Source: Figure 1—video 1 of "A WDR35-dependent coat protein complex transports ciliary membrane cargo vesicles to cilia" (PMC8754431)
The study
The authors use mouse embryonic fibroblasts (MEFs) with and without WDR35 (IFT121), a component of the intraflagellar transport complex IFT-A, to ask how proteins are carried to the primary cilium.

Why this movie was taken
Centriolar satellites are implicated in building cilia, so the authors filmed them live in both genotypes. Left panel: wild type (WT). Right panel: Wdr35 null (Wdr35-/-). Magenta: PCM1, a centriolar satellite marker, endogenously SNAP-tagged and stained with SNAP-TMR dye. Gray: microtubules, stained with SiR-tubulin. Green: ARL13B-EGFP, an introduced ciliary membrane-associated protein. Cells were serum-starved for 24 h to induce cilia. Leica SP5 confocal, 63× oil objective. Scale bars: 5 µm left, 4 µm right, so the magnifications differ. Each panel has its own clock: 0 to about 8 min 51 s left, 0 to about 7 min 59 s right. Compiled at 5 frames per second.

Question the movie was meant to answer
How are PCM1-marked satellites distributed and how do they behave over time in cells with and without WDR35?

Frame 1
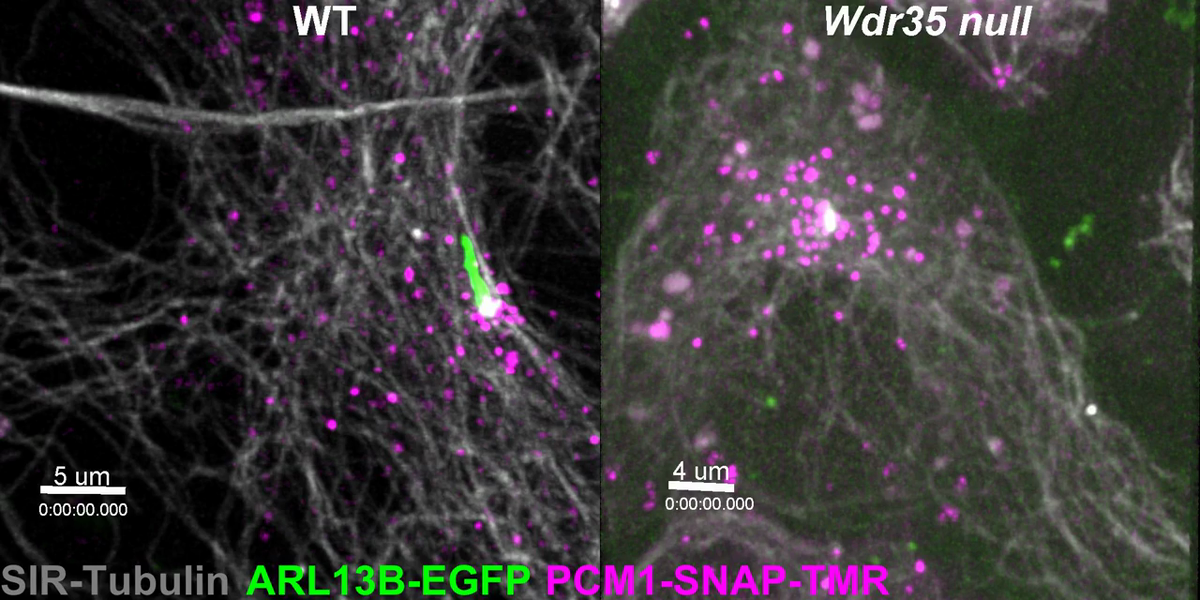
A serum-starved fibroblast turns its mother centriole into a basal body and grows a primary cilium from it. Centriolar satellites, PCM1-scaffolded granules without membranes, gather around that centre. In other work they move along microtubules with dynein and kinesin and help deliver or store centrosomal and ciliary proteins. IFT-A, which includes WDR35, is known for retrograde transport inside the cilium and for bringing in membrane proteins such as ARL13B. The movie tests whether satellites still gather and move when WDR35 is missing.

The wild-type cell is already ciliated: an ARL13B-filled cilium about 4 µm long rises from a tubulin-bright focus, presumably the basal body. PCM1 granules pack tightly against this base, and others are scattered through the microtubule network.

The null cell also keeps satellites around a tubulin-bright focus, probably its centrosome, so WDR35 is not needed to make or gather them. Here they form a looser halo several micrometres wide, though one cell per genotype cannot establish a difference. No ARL13B-filled cilium rises from this focus, consistent with failed ciliary assembly or ARL13B entry. The larger, paler bodies are probably dye-accumulating vesicles rather than satellites. Movement cannot be judged yet.

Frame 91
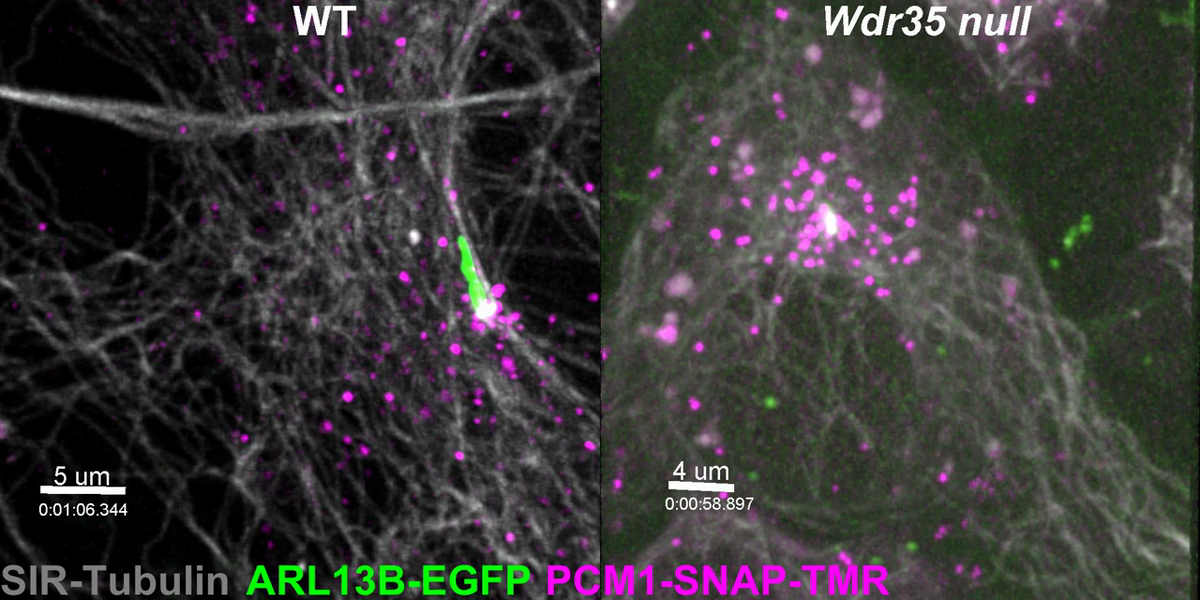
Satellites in both cells keep a stable gathering around the centre while individual granules shift, so over about a minute the pattern is steady but not frozen. In the wild-type cell, PCM1 granules still crowd the ciliary base with small changes in arrangement, and one stays beside the distal part of the cilium. Several farther away, including a loose trio deeper in the microtubule network, barely move, while others appear or vanish between time points. The persistent ones are probably tethered or paused. The others may have been carried along microtubules or left the focal plane: in other work motor-driven runs last seconds, too brief to follow when images are about 20 s apart.

The null cell's satellites also reshuffle without the halo dispersing or collapsing onto its centre, so losing WDR35 does not immobilise them. Motor use and speed cannot be compared here. The wild-type cilium keeps its length, and the null focus still carries no ARL13B-filled cilium.

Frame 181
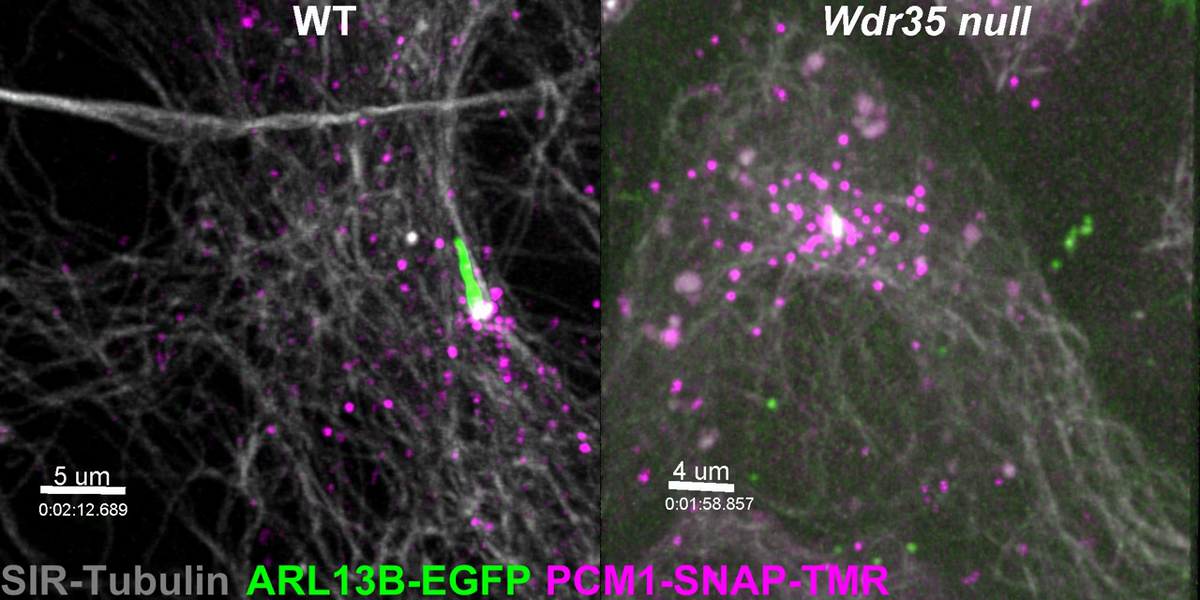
Satellites in both cells mix long pauses with occasional relocation, so the gathering lasts while its members change. In the wild-type cell, about 5 µm from the ciliary base, an elongated PCM1 body resolves in the last step into two granules that sit about 1.3 µm apart, having been only about 0.4 µm apart. Touching satellites have separated, or one fused body has divided; fusion and fission are reported in epithelial cells (PMC7326281).

In the null cell, two granules along the edge of the dark, probably nuclear, region hold their positions for the whole minute, likely tethered or paused on microtubules. At the halo's edge, two neighbours about 1 µm apart close to roughly 0.5 µm, then only one spot remains. They may have fused, but overlap or loss of one from focus would look the same. Another granule beyond the halo disappears as one appears nearer the centre, possibly an inward run of about 2 µm, though 20 s gaps leave its identity uncertain.

PCM1 granules still hug the wild-type ciliary base, and the cilium keeps its length. The null focus still bears no ARL13B-filled cilium, although satellites remain around it. That fits a block other than failed satellite gathering, but does not test what they deliver.

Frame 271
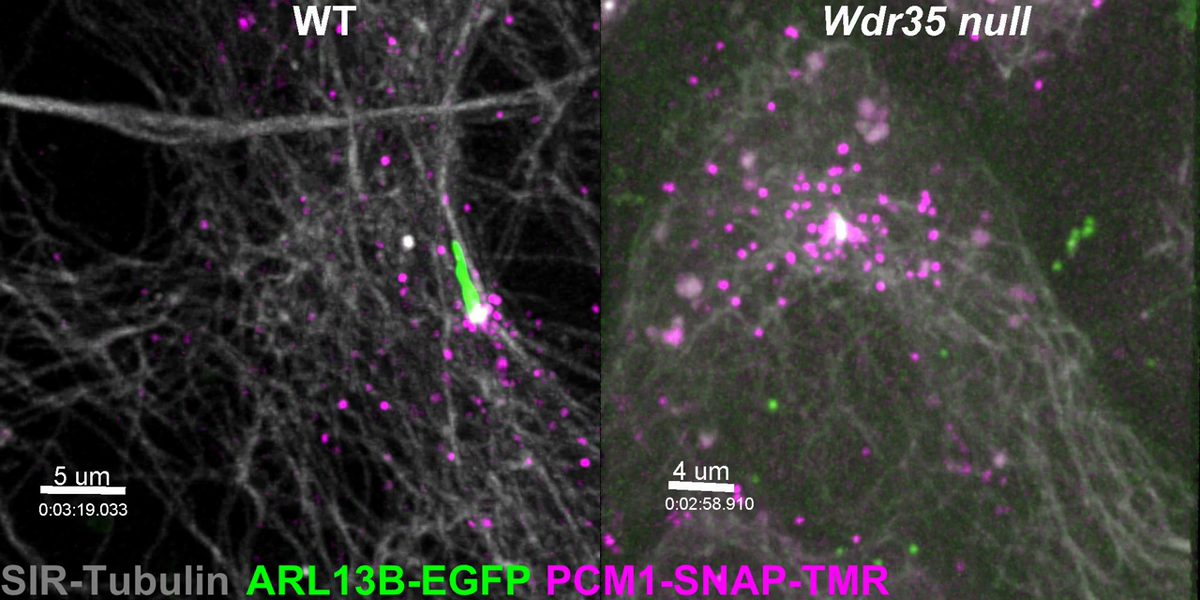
Satellites keep meeting and parting without settling into one body, while others stay paused. In the wild-type cell, the two granules that had just separated merge again into one oval within a step, then resolve once more and end about 0.9 µm apart. They are probably loosely tethered neighbours whose images overlap when they come close, although brief fusion cannot be excluded. Another pair, at the far end of the microtubule stream leading from the base, parts from about 0.7 to 1.3 µm in the last step, so close contact there was not lasting fusion. All three granules of the trio deeper in the network still hold their places after more than three minutes, moving only with the cell, as expected for satellites that are anchored or without an active motor.

In the null cell, two granules about 14 µm from the centre are lost one after the other, and a compact cluster near the cell's edge appears for only one time point. The halo's inner members mostly persist with sub-micrometre to micrometre shifts. Peripheral satellites therefore still turn over without WDR35, by transport or by leaving focus, while the centre retains its own. The wild-type cilium keeps its length, and the null focus still bears no ARL13B-filled cilium.

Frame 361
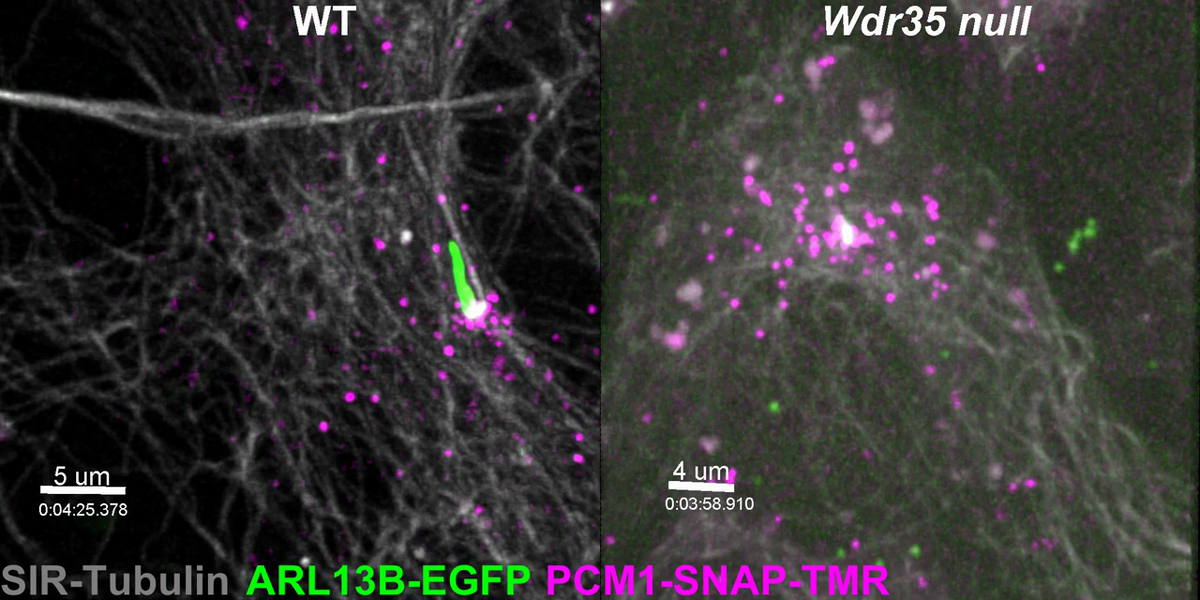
Satellites keep swapping places around a stable core, and neighbours can separate widely. In the wild-type cell, the two granules that had been meeting and parting now move clearly away from each other, from about 0.9 to 2.5 µm in one step and to about 3.7 µm by the last. One stays near its place while the other goes nearly 2 µm farther from the ciliary base. Kinesin could drive that outward move, if it is the same granule throughout.

In the null cell, three granules on one flank of the halo blur into one mass, then partly separate again within a minute. Two others close from about 1.4 to 0.6 µm and remain separate. This weakens the case for fusion in the earlier merger; transient contact or overlap now seems more likely. At the opposite flank, outlying null-cell granules vanish as another appears beside a long-paused satellite, about 4–5 µm away toward the centre, in one 20 s step. An inward microtubule run, probably by dynein, could cover that distance, but identity is uncertain. Granules along the nuclear edge still hold, so tethering and probable transport both persist without WDR35.

Two members of the wild-type trio draw together from about 2.5 to 1.6 µm; the third holds nearby. The base stays crowded and the cilium keeps its length; the null focus still lacks an ARL13B-filled cilium.

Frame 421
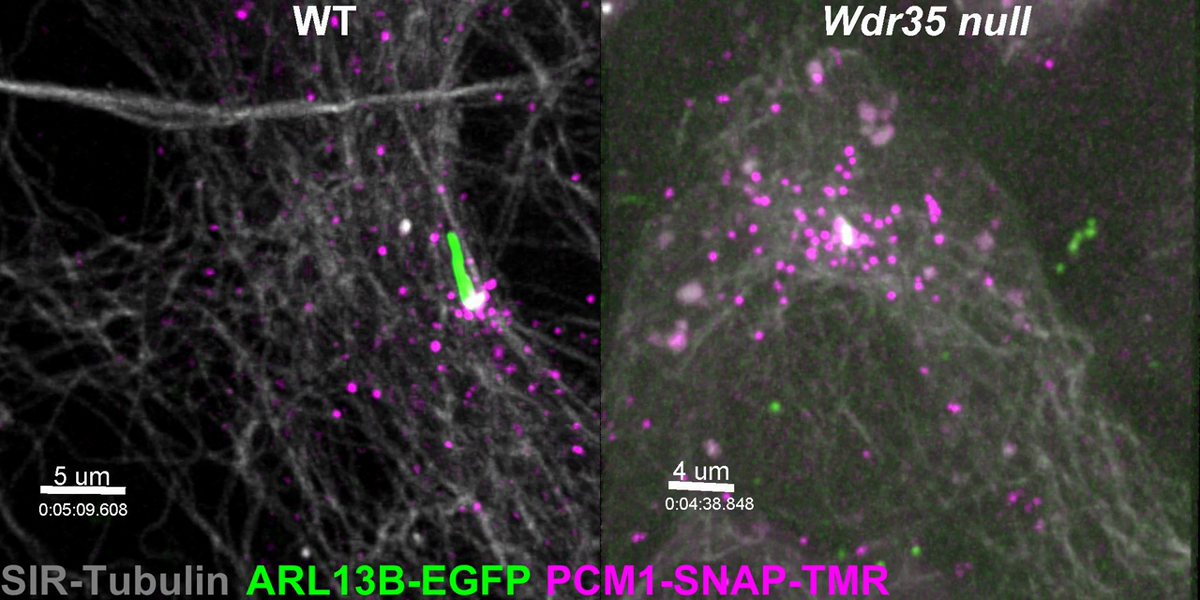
Satellites drift over short distances and reverse rather than travelling steadily inward, and even long pauses end. In the wild-type cell, the trio's third granule, which had held its place for more than four minutes, moves about 1.5 µm in one 22 s step. That brings it from about 2.3 to 1.4 µm of its nearer partner, before it eases back to about 1.8 µm. A tether probably gave way to a brief motor pull, or to opposing pulls by dynein and kinesin. Its two partners end near their starting spacing, about 1.5 µm. The widely separated pair also draws back from about 3.7 to 2.7 µm. The base and microtubules shift together, so that shared movement is drift, not satellite transport.

In the null cell, granules on one flank of the halo line up again as an elongated mass, supporting repeated contact or overlap over lasting fusion. A lower group on that flank thins, and one of its members may have moved outward by about 2.7 µm in two steps. Granules near the cell edge reappear as a small cluster lasting two time points, while those along the nuclear edge hold. Satellite exchange thus continues without WDR35. The wild-type cilium keeps its length; the null focus still lacks an ARL13B-filled one.

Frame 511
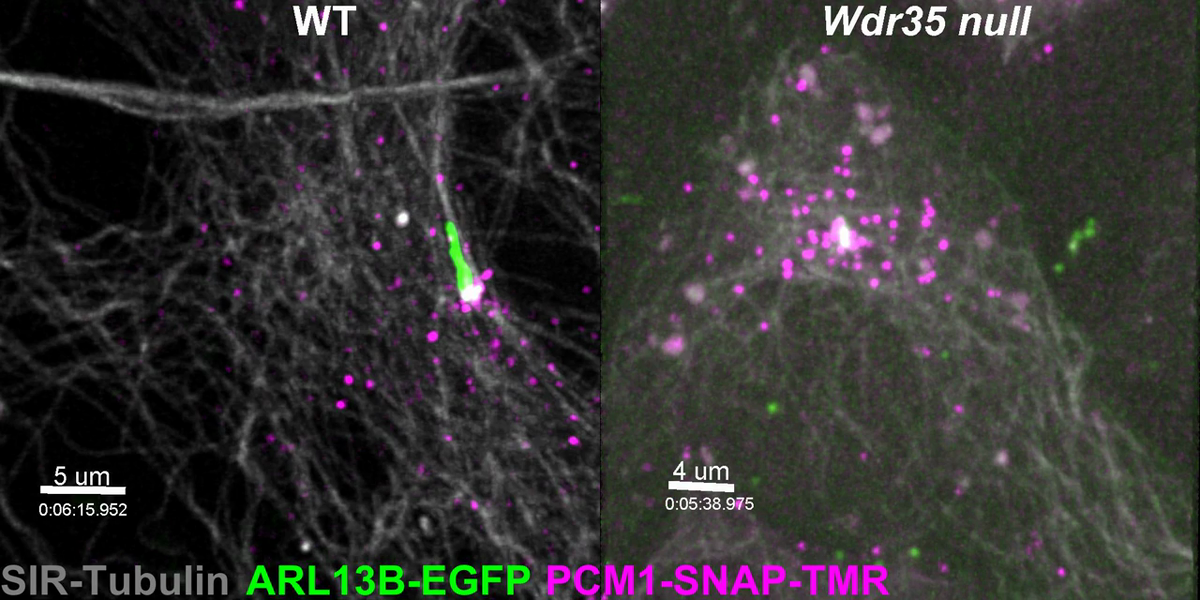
Satellites continue to make short, reversible moves around a persistent core. In the null cell, one isolated granule at the outer flank gives a clearer example because it has few neighbours to be confused with: over two 20 s steps it moves about 2 µm toward the centre, then about 1 µm back out. That could be opposing dynein and kinesin pulls or loose tethering; net displacement at this sampling cannot separate them. On the opposite flank, the elongated mass resolves into distinct granules, further weakening the case for lasting fusion, and the thinned lower group regains neighbours. The small cluster near the cell edge is gone again. One nuclear-edge satellite shifts by just under 1 µm after holding still, so even long-paused granules have some freedom without WDR35.

The wild-type trio tightens and loosens by only tenths of a micrometre, while satellites still crowd the base. The cilium bends slightly but keeps its length; the null focus still lacks an ARL13B-filled cilium.

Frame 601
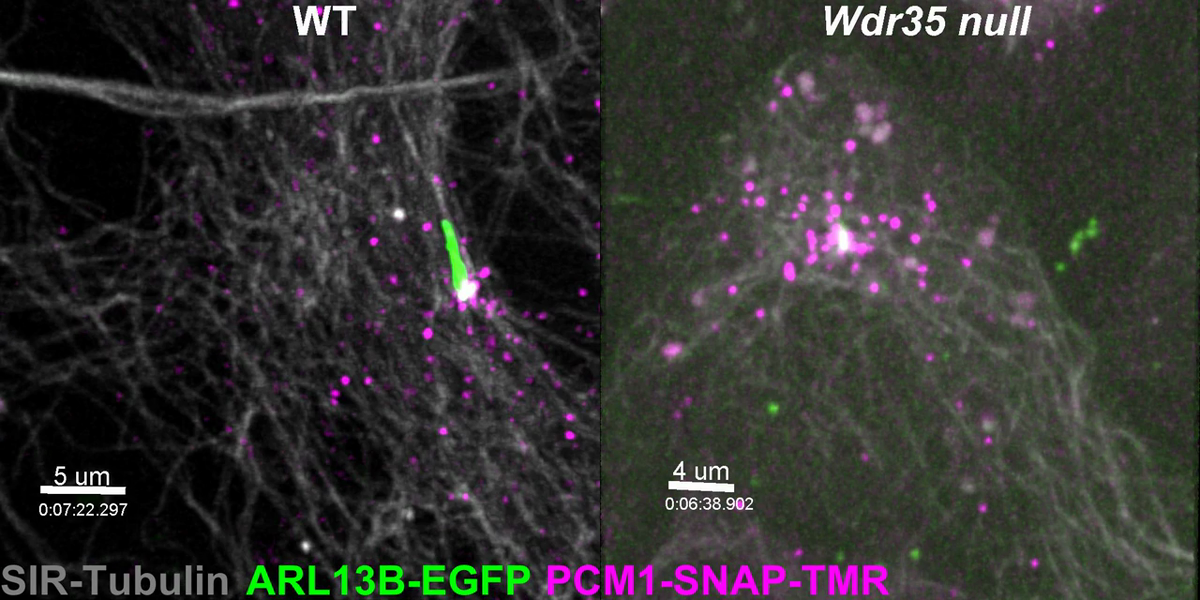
Satellites in the null cell now rearrange mainly by drawing together locally, while its centrosomal gathering stays in place. On one flank of the halo, two satellites already touching, about 0.6 µm apart, blend into one oval body that is still present 20 s later. This reopens the possibility of fusion, but earlier masses came apart again, so close contact below the resolution limit is as likely. Toward the narrow end of the cell, another pair closes from about 2.6 to 1.2 µm, mostly in the last step. Satellites opposite the oval thin out, and one farther out may creep about 2 µm inward over three steps, a possible dynein-driven move whose identity is uncertain. One nuclear-edge satellite holds, while the second of that pair hops about 1 µm toward the centre and then pauses again.

In the wild-type cell, a fourth granule appears about 0.6 µm from a trio member, through arrival, separation of overlapping granules or a focus change. Its ciliary base stays crowded and the cilium keeps its length. At one end of the null focus a faint ARL13B patch, only about half a micrometre across, shows more clearly than before, perhaps a stunted cilium or local membrane; no ARL13B-filled cilium extends from it.

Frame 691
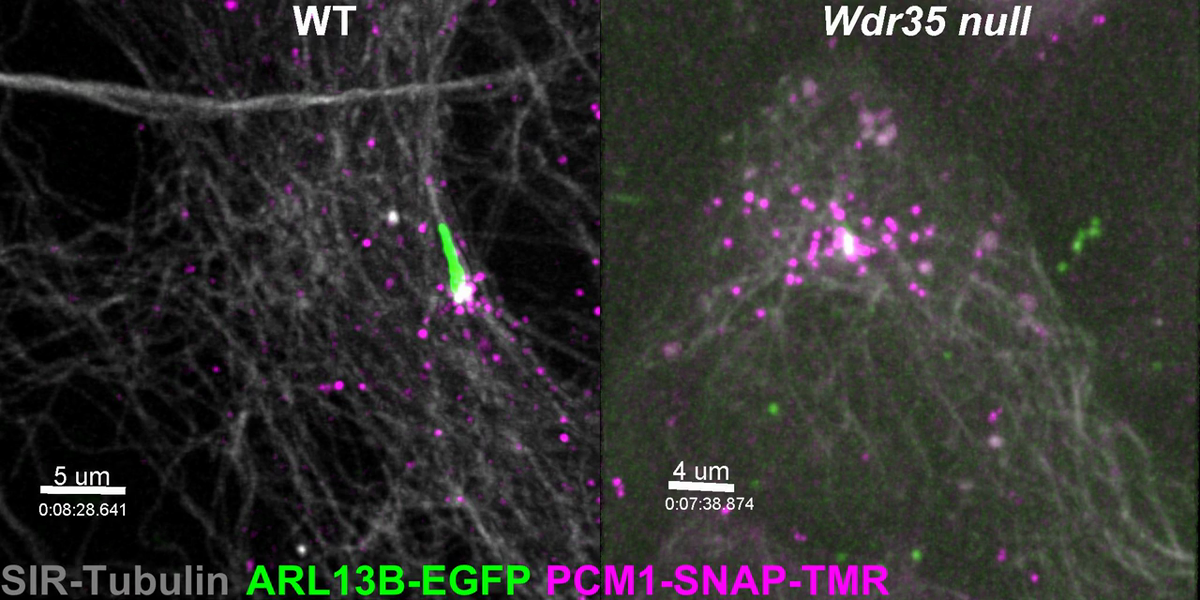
Satellites in the null cell mostly undo their earlier contacts, while the gathering around the centrosome persists. The oval body becomes lobed within 20 s and then resolves into about three granules, so the possible fusion raised in the last note now looks more like reversible clustering or overlap. The pair near the narrow end of the cell also parts, from about 1.2 to 2.6 µm, before both leave view by capture, transport or a focus change.

On the halo's nuclear-facing side, one granule disappears as another nearer the centre enlarges, a possible inward run of about 2 µm with uncertain identity; the inner granule then holds. The two nuclear-edge satellites stay put, so brief moves and long pauses still coexist without WDR35.

The wild-type granules far from the base rearrange into a row about 2.4 µm long, perhaps along a shared microtubule. Satellites still crowd the base and the cilium keeps its length. At the null focus, a faint ARL13B hint is too small to call a cilium.

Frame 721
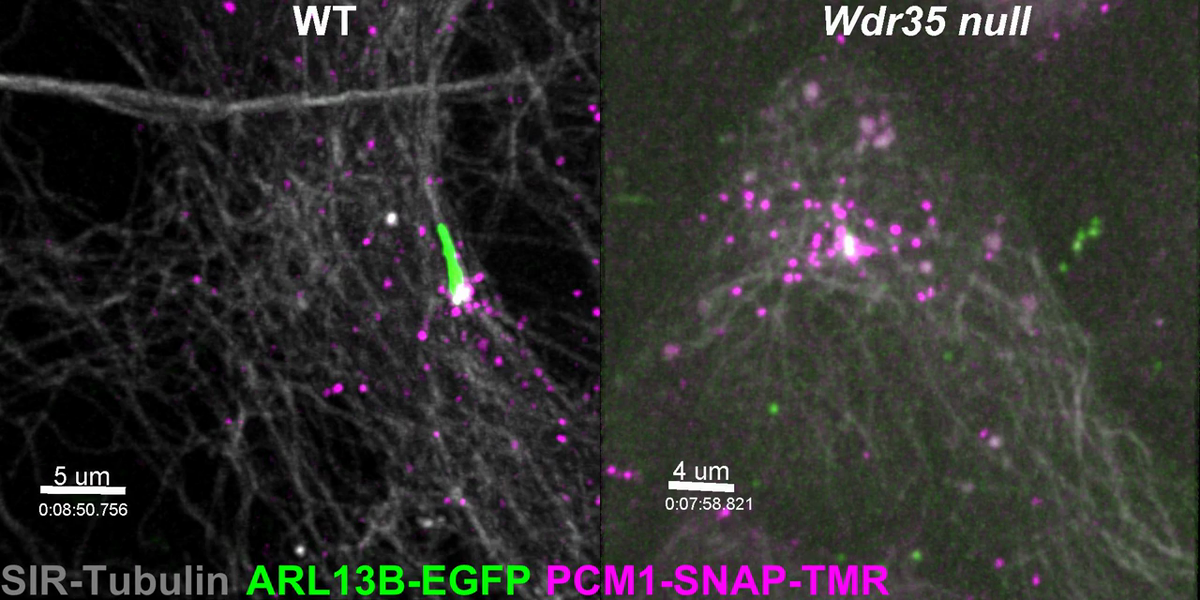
Satellites end the recording still gathered around the centre, while individual granules move locally. In the null cell, two touching satellites on one flank of the halo become one rounder body in a single 20 s step; given the earlier separations, contact below the resolution limit is as likely as fusion. A small group beside a paler, probably dye-loaded vesicle shifts roughly 1.3 µm, mostly sideways to the centre, perhaps along another microtubule. The nuclear-edge pair still holds, probably tethered. In the wild-type cell, the row changes only by tenths of a micrometre, the base stays crowded and the cilium keeps its length. The faint ARL13B hint at the null focus never extends.

Over about eight minutes, then, this null cell gathers and rearranges satellites without WDR35, consistent with a ciliary defect elsewhere. Its centrosome has slid about 1.6 µm toward the probable nucleus, and the satellites travelled with it, as expected if they are held on its microtubule array. Fewer granules are distinct than at the start in both cells, roughly 40–45% fewer in the null and a third fewer in wild type; dye fading or focus could cause this as easily as dispersal. One cell per genotype cannot exclude subtler differences in satellite speed, spread or cargo.

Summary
A serum-starved fibroblast grows its cilium from a basal body. PCM1 satellites gather around this microtubule-organising centre, where other work gives them roles in delivering or storing ciliary proteins. The wild-type cell is ciliated from 0:00: its ARL13B-filled cilium stays about 4 µm long to 8:51 while satellites crowd the base. Cilium, base and microtubules drift together, so part of the apparent satellite motion is shared by the whole cell.

The null cell keeps satellites around a bright tubulin focus, probably its centrosome, from 0:00 to 7:59. No ARL13B-filled cilium rises there; only a faint patch about half a micrometre across shows at one end, clearest near 6:00–6:20. The focus slides about 1.6 µm toward the probable nucleus and the halo follows. In both cells, single granules mix long pauses with short, often reversible moves. A wild-type body resolved into two granules by 2:13; they touched again, then stood about 3.7 µm apart at 4:25. Another wild-type granule held for more than four minutes, then moved about 1.5 µm by 4:47. A null granule moved about 2 µm inward and 1 µm back by 5:39, and an apparently fused null body seen at 6:39 separated by 7:39. Dynein, kinesin and tethering could explain this, but none was tested.

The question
The movie answers partly. Satellites surround the centre in both genotypes throughout, as the first, middle and last frames show, so this null cell gathers them without WDR35. Its halo reaches about 5–6 µm from the focus, looser than the wild-type crowd at the ciliary base. Both also rearrange: compare 2:13, 4:25, 5:10 and 8:51 in wild type with 1:59, 4:39, 6:39 and 7:59 in the null. The ciliary defect therefore probably lies elsewhere. Distinct granules become fewer in both cells, by roughly a third in wild type and 40–45% in the null, which dye fading or focus change could explain. With one main cell per genotype, steps of about 20 s and granules leaving focus, the movie cannot establish equal speed, direction, number or cargo, or whether the looser halo is genotype-dependent.

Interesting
1. A wild-type satellite appears to stay 0.5–1 µm beside the distal cilium at every time point from 0:00 to 8:51, moving with the drifting cell. It may be held by nearby microtubules or a ciliary pocket. Confidence is high for persistence, low for attachment. Faster three-dimensional imaging, with brief nocodazole treatment or pocket markers, would test this.

2. A beaded ARL13B-positive string, about 3–4 µm long, lies beyond the null cell's visible microtubules and shifts by only about half a micrometre throughout. It could be released membrane, a thin cell process or debris. Confidence is high that it is stable, low on origin. A whole-membrane marker, electron microscopy and counts in both genotypes would distinguish these.

3. The null cell contains large pale bodies carrying both dye signals, not obvious in the wild-type cell. They may be lysosomes accumulating dye, perhaps more abundant or simply in focus here. Confidence is moderate for vesicles, low for a genotype effect. LAMP1 labelling, unlabelled controls and many cells would test it.

